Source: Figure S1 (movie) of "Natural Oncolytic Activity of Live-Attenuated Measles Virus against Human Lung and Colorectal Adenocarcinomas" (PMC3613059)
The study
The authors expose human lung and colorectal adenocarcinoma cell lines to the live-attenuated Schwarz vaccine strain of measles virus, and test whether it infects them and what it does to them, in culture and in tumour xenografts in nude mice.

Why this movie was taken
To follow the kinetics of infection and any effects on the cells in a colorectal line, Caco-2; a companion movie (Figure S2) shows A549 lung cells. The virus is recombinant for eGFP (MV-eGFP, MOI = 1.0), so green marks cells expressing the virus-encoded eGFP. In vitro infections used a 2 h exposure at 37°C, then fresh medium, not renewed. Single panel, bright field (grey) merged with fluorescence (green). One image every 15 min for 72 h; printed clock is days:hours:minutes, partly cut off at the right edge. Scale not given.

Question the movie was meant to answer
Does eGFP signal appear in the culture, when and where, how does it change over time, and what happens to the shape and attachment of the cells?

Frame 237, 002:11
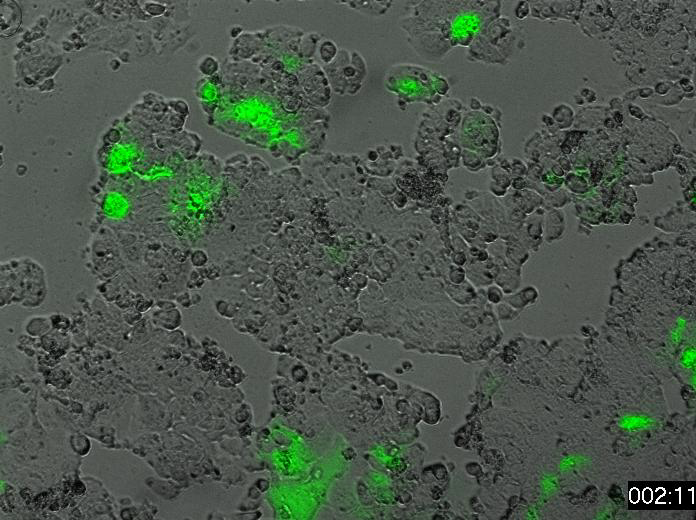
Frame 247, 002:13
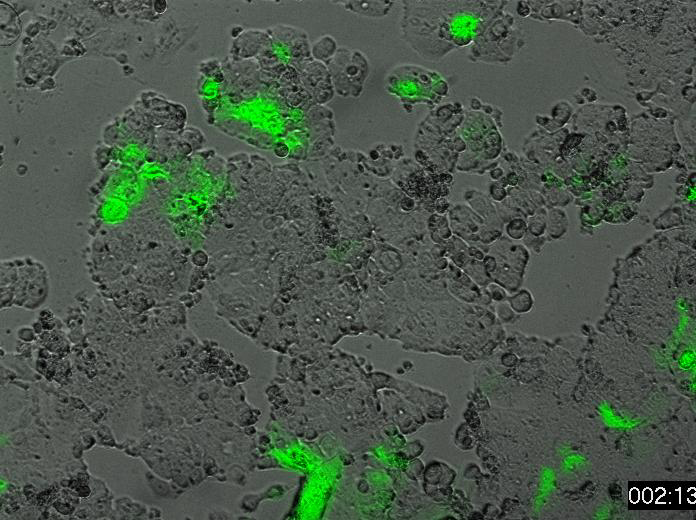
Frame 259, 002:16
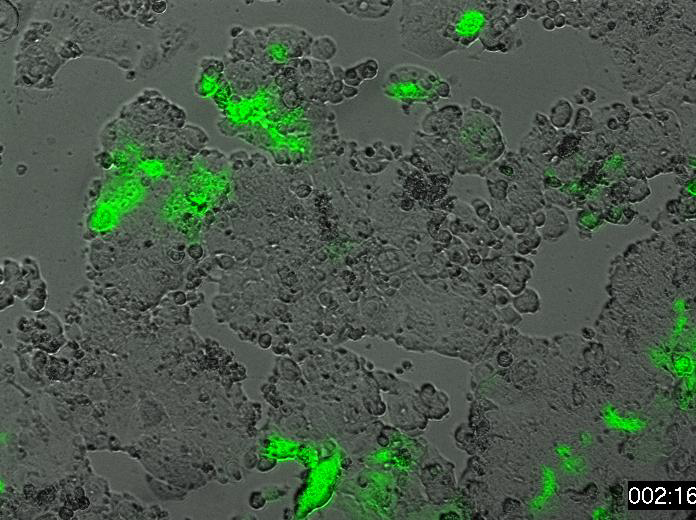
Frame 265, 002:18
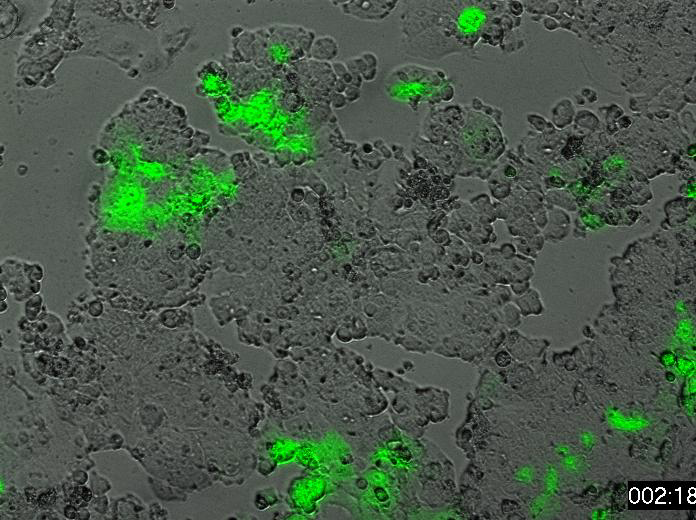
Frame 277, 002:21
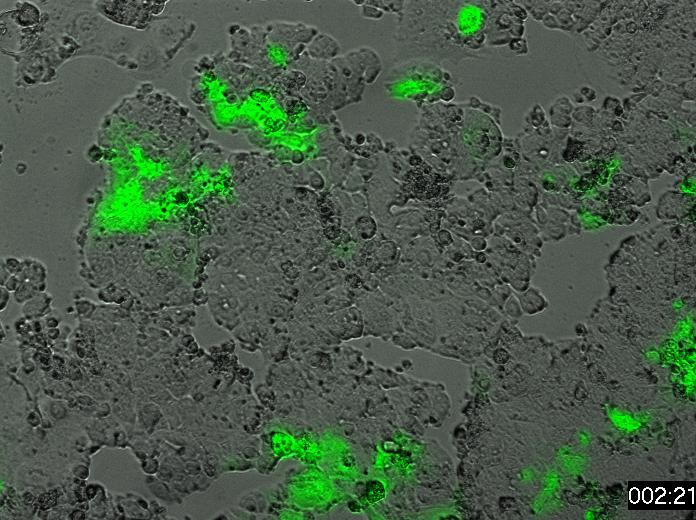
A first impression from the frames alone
Reporter joins separate infected foci in abrupt sequential steps after many hours of separation. Seen: the compact lower outer focus and the upper outer focus are separate up to about 60:15, form one band by 61 h, and the compact end then disperses toward the inner focus between about 64:30 and 65:15. Notes record that the upper focus dims as the gap fills. Foci elsewhere took many hours to appear. Established: measles H and F can open pores or fuse cells, and cytosolic eGFP can then redistribute. Inference: existing eGFP redistributes stepwise through infected or weakly infected cells, so late growth in positive area may partly be sharing of reporter rather than new infection. Membranes and nuclei are unresolved, and cell movement remains possible.

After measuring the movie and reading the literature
Infected cell patch suddenly spills its glow sideways
In one island of colon cancer cells infected with glowing measles vaccine virus, green signal spilled within single 15-minute intervals from bright patches into adjacent cell areas on two occasions, one of them well supported as cell fusion, a process the source paper already describes for this movie.

No membrane or nuclear label, photobleaching or fusion block exists in this movie, so the opening of membranes is untested. What follows is from one island in one movie.

Measles-infected cells carry viral proteins that fuse them to their neighbours, and dissolved eGFP then spreads through the shared cytoplasm (established knowledge). The first reader saw separate green patches join in sudden steps. Two of the three joins are there. At 60:15-60:30 the gap between the outer foci rises from 67 to 113 in one frame while the upper focus, not the compact lower one, starts a fall from 167 to 64. At 64:30-64:45 the area beside the compact end doubles from 43 to 87 and the compact end falls from 165 to 69 over four frames. The third join is only contact: the inner focus shows no step. The earlier separation is also overstated; the outer patches lay close together for hours and nearly touch in the paper's 48 h still.

Fusion or movement? The rounded lower cell once lay over 47% of the area it later fills, so flattening is a real rival. In a stricter test I used only pixels still dark just before the second step. Their bright-field texture stays in place into the first green frame (0.47-0.81 against a random 99th percentile of 0.39 or less) and then falls to random level. That is what filling of a resident cell predicts. Results against this: the same test was also passed by a small patch during a plain contraction at frame 216 (0.85), and one unlabelled patch lost texture with no green. For the first step only 150 pixels could be tested. I put fusion at about 80% for the second step and 60% for the first.

How general is it? A census of sudden fills gives six events, led by the second step (553 px). The next, at 239->240, fails the texture test, so no second site is confirmed. The first step does not enter the census because its gap was already faintly green. In A549, 7 of 8 small events viewed are rounded or dying cells or debris, in line with the paper's statement of only small syncytia.

Sharing of reporter adds little to late growth in green area: about 5% for the second step. Amounts lost and gained cannot be balanced on this overlay.

The paper already cites this movie for fusion of infected cells with neighbours, and rapid flow of measles-encoded GFP into adjacent cells is reported elsewhere. Only the timing of one well-supported and one weaker step is added.

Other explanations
1. Respreading or crawling of the rounded donor (about 17% for step 2, 30% for step 1). For: 47% of the step-2 recipient was green at frame 210 before the focus contracted, and flattening also dims a thick cell. Against: texture of never-green-at-259 pixels persists in place into the first green frame. The control at frame 216 shows this test can be passed by a shape change.
2. New expression in the recipient (under 5%). Against: doubling in 15 min with simultaneous donor loss; other foci brighten over hours. Slow brightening before both steps could include some of it.
3. Focus, drift, splice or display artefact (under 3%). Against: no duplicates, mostly sub-pixel jitter, flat control patch, local and separately timed steps.
4. Leakage from a dying cell (under 3%). Signal stays within cell-like borders and island signal keeps rising.
5. Stable pores without full fusion (about 10%, counted inside the fusion estimate). Not separable here; later texture remodelling leans to full fusion.

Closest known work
PMC3613059 (opened, the source): fusion of infected Caco-2 cells with neighbours, stated for this movie. Left as new: only the timing of one or two events.
PMC6879720 (opened, nearest outside paper): cytosolic GFP from measles virus 'rapidly flows from infected into adjacent cells' in human airway epithelium (citing its ref 24, not opened), and in immortalized monolayers fusion pores expand rapidly into syncytia. Same: rapid reporter transfer to neighbours by measles. Differs: airway epithelium with intact membranes, wild-type strain; joining of separate foci not in the parts read.
PMC11756793 and PMC8472861 (opened, passages only): paramyxovirus fusion and syncytia; no live joining of foci in those passages.
PMC6669668 (opened by word search): measles vaccine virus in colorectal lines; no match for syncytia, fusion, time-lapse or live cell.
PMC13729160 (not opened; abstract opening): H, F and M reach new airway cells ahead of replication proteins.

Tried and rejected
Mass balance: 59% and 45%, rejected as a test because of the nonlinear overlay and near-ceiling pixels.
First texture test on whole rectangles (0.72 and 0.61): replaced, because it included pixels that were already green.
Exchange with the inner focus at 260-265: rejected, no step.
Right-hand 239->240 fill as a repeat: rejected after the texture test.
Bottom-island fill at 261-263 as a repeat: unresolved; correlations 0.31, 0.82, 0.46 with strong shape change.
Top-island event at 217-218: not clearly a fusion.
Sharing of reporter as the main source of late area growth: rejected, about 5% for step 2.
A549 events: 7 of 8 viewed, none a clear fill.

